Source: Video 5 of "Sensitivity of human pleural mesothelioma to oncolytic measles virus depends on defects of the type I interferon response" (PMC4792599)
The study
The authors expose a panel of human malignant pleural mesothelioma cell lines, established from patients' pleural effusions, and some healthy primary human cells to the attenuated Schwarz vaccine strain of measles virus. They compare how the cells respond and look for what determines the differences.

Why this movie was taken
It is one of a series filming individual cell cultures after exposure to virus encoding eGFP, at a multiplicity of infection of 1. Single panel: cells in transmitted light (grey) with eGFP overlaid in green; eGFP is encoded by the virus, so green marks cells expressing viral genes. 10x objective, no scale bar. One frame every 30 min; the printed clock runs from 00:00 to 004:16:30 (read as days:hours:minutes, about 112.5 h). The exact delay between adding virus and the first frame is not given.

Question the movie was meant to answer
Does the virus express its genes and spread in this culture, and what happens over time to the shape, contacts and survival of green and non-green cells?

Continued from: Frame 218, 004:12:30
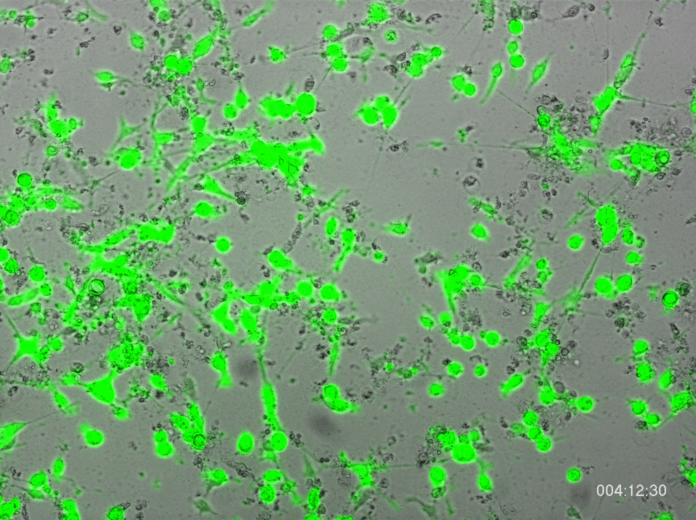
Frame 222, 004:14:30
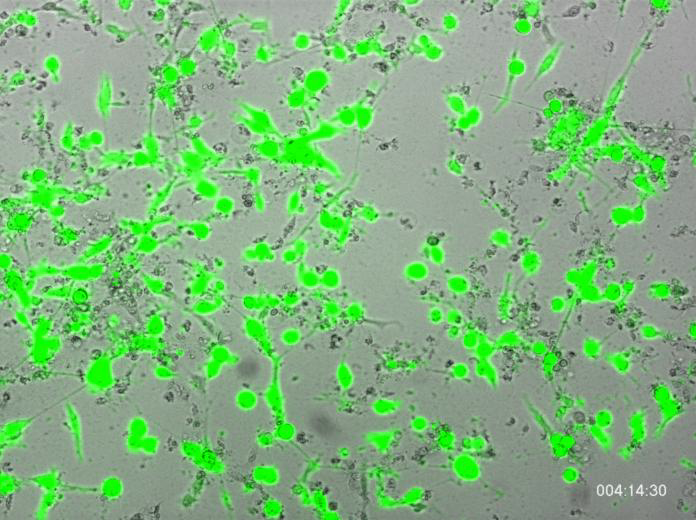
The infected cells are still cycling between stretching and contraction, and one of the largest now appears to rupture. The large cell of the left cluster that had spread thinly and later grown a tail is a bright, branched, tapered body at 004:13:30. At 004:14:00 its eGFP is gone from most of that outline and granular material keeps the same tapered shape. Reporter lost within half an hour while the shape stays in place fits membrane failure better than retraction or migration, so this probable syncytium ended in lysis.

Below it, the large eGFP-positive body draws out into a long downward tail by 004:14:00 and is compact again at 004:14:30, probably because its leading attachment failed under actomyosin tension. The cell held between opposing processes slides toward its lower anchor, thickens by 004:14:00, then lengthens again along the persistent strand.

Just below the left-centre, bright cells join into a continuous band by 004:14:00 that is broken half an hour later, again favouring aggregation. The upper-left mass also sheds its left part by 004:13:30, while its core stays joined and sends an arm to the pressed spheres above the centre by 004:14:30. It is therefore at least partly an aggregate, though its core could still be fused. Loss elsewhere remains gradual.

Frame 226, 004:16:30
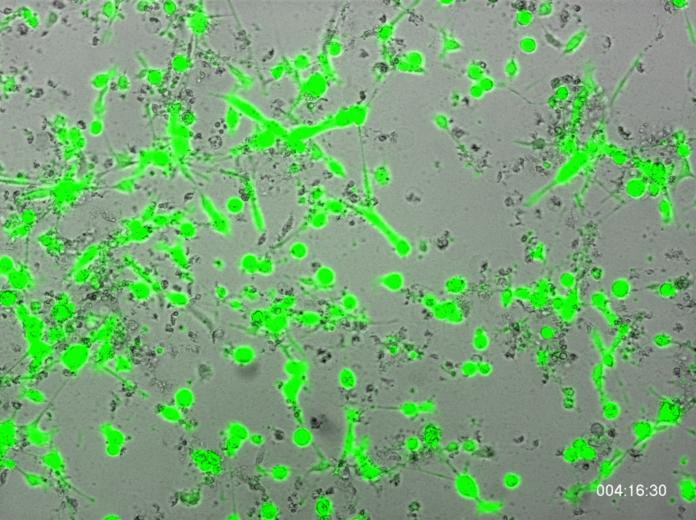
The infected culture ends in slow attrition, with many surviving cells still contractile, adherent and strongly eGFP-positive. The upper-left mass draws into a slimmer, branched body with long tapered arms. Its right arm has taken in the pressed spheres above the centre, which had been separate for hours, so the final body is assembled from several cells; late fusion is possible, but closely adherent cells would look the same. A straight strand ties the end of that arm to a crowd below, which becomes angular by 004:16:00; by 004:16:30 a long spindle stretches away from the strand's foot, implying tension along this line. To its left, another body sends out radiating processes. The spindle on the right thins its upper process and extends the opposite way.

Few attached cells lack eGFP, though a faint spindle left of centre persists; it may be uninfected, resistant or leaking reporter. A faint, diffuse eGFP signal over bare substrate, absent before the sheet began to break up, has grown since, probably reporter released by ruptured cells, although out-of-focus cells could add to it. Overall, measles virus spread through nearly all surviving cells, with limited fusion. Sheet breakdown and death followed that spread, consistent with virus-driven killing, although this movie contains no uninfected control.

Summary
Measles virus enters human mesothelioma cells, transcribes its genome in the cytoplasm and, in this culture, spreads through nearly all surviving cells. At first the spindle-shaped cells carried no visible eGFP, and they kept dividing and moving until they nearly filled the sheet. eGFP appeared faintly near 15:00 in scattered cells and marked well over a dozen by 20:00, probably primary infections. It then intensified within cells, and positives rose slowly to about 35 by 001:10:30, partly through division of infected cells. From about 001:20:00 dim cells appeared around bright ones, bringing positives to 50 or more by 002:01:00, and well over 150 were positive by 002:11:30, which fits second-round local transmission. Infected cells rounded, shrank or stretched, granular remains accumulated, and the sheet was visibly thinning by 002:23:30. By 003:02:00 infection reached nearly everywhere. Loss was asynchronous afterwards: single cells lost their eGFP within half an hour and left granular remnants, while many strongly positive cells were still contracting, re-spreading and pulling on anchors at 004:16:30. Fusion was limited, with a few probable syncytia.

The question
The movie answers clearly for expression and spread: no cell is positive at 00:00, scattered patches are at 002:01:00, and most remaining cells are by 003:11:30. It answers partly for shape, contacts and survival. Positive cells lose sheet contacts, round up or form long processes, and many disappear, while others persist to 004:16:30. Negative cells stay flat and nearly confluent at 002:01:00, but few remain later; many probably became infected, others retracted, left or died. Virus-driven killing is the likely explanation: two large infected bodies appear to rupture, and diffuse eGFP builds up over bare substrate. But a few cells died before any eGFP was visible, there is no uninfected control or death marker, and cell fates were rarely traceable. Saturated eGFP hides nuclei and boundaries, and the cell line is uncertain.

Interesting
1. Infected cells stay mechanically active. Many round, re-spread and bear traction more than a day after the sheet fails, and one bright cell is drawn along a strand until it touches its neighbour. Viral expression may disrupt cell–cell contacts before contractility. I am confident of the behaviour, not the cause. Traction-force imaging with a death dye and junction markers would test it.

2. Spread occurs mostly without obvious fusion, but fusion is probably not absent. Crowds repeatedly came apart, and the upper-left mass shed one part and took in separate cells. Yet one bright sphere about doubled in projected area by 002:06:00 as neighbours vanished, and a thin cell several times the usual area spread, retracted from 003:19:00 and apparently ruptured at 004:14:00. In another culture of this series broad diffuse bodies are prominent by 002:01:00, so the extent of fusion seems to depend on the cells. Low surface H/F or CD46 here could favour transmission by contact or released virus. Moderately confident. Measure surface H, F and CD46, label nuclei and membranes, and add fusion-inhibiting peptide or neutralising antibody.

3. An infected cell divides. A dim positive cell rounded at 001:03:00, held a metaphase-like band from 001:03:30 to about 001:06:00, became two touching spheres at 001:07:30 and gave two separate dim daughters by 001:09:30. Division can pass infection to both daughters. High confidence for this division; low confidence that its four-hour duration, against an hour or less in an early eGFP-negative cell, reflects the virus. Track histone-labelled nuclei in infected and uninfected cells, with and without cell-cycle arrest.

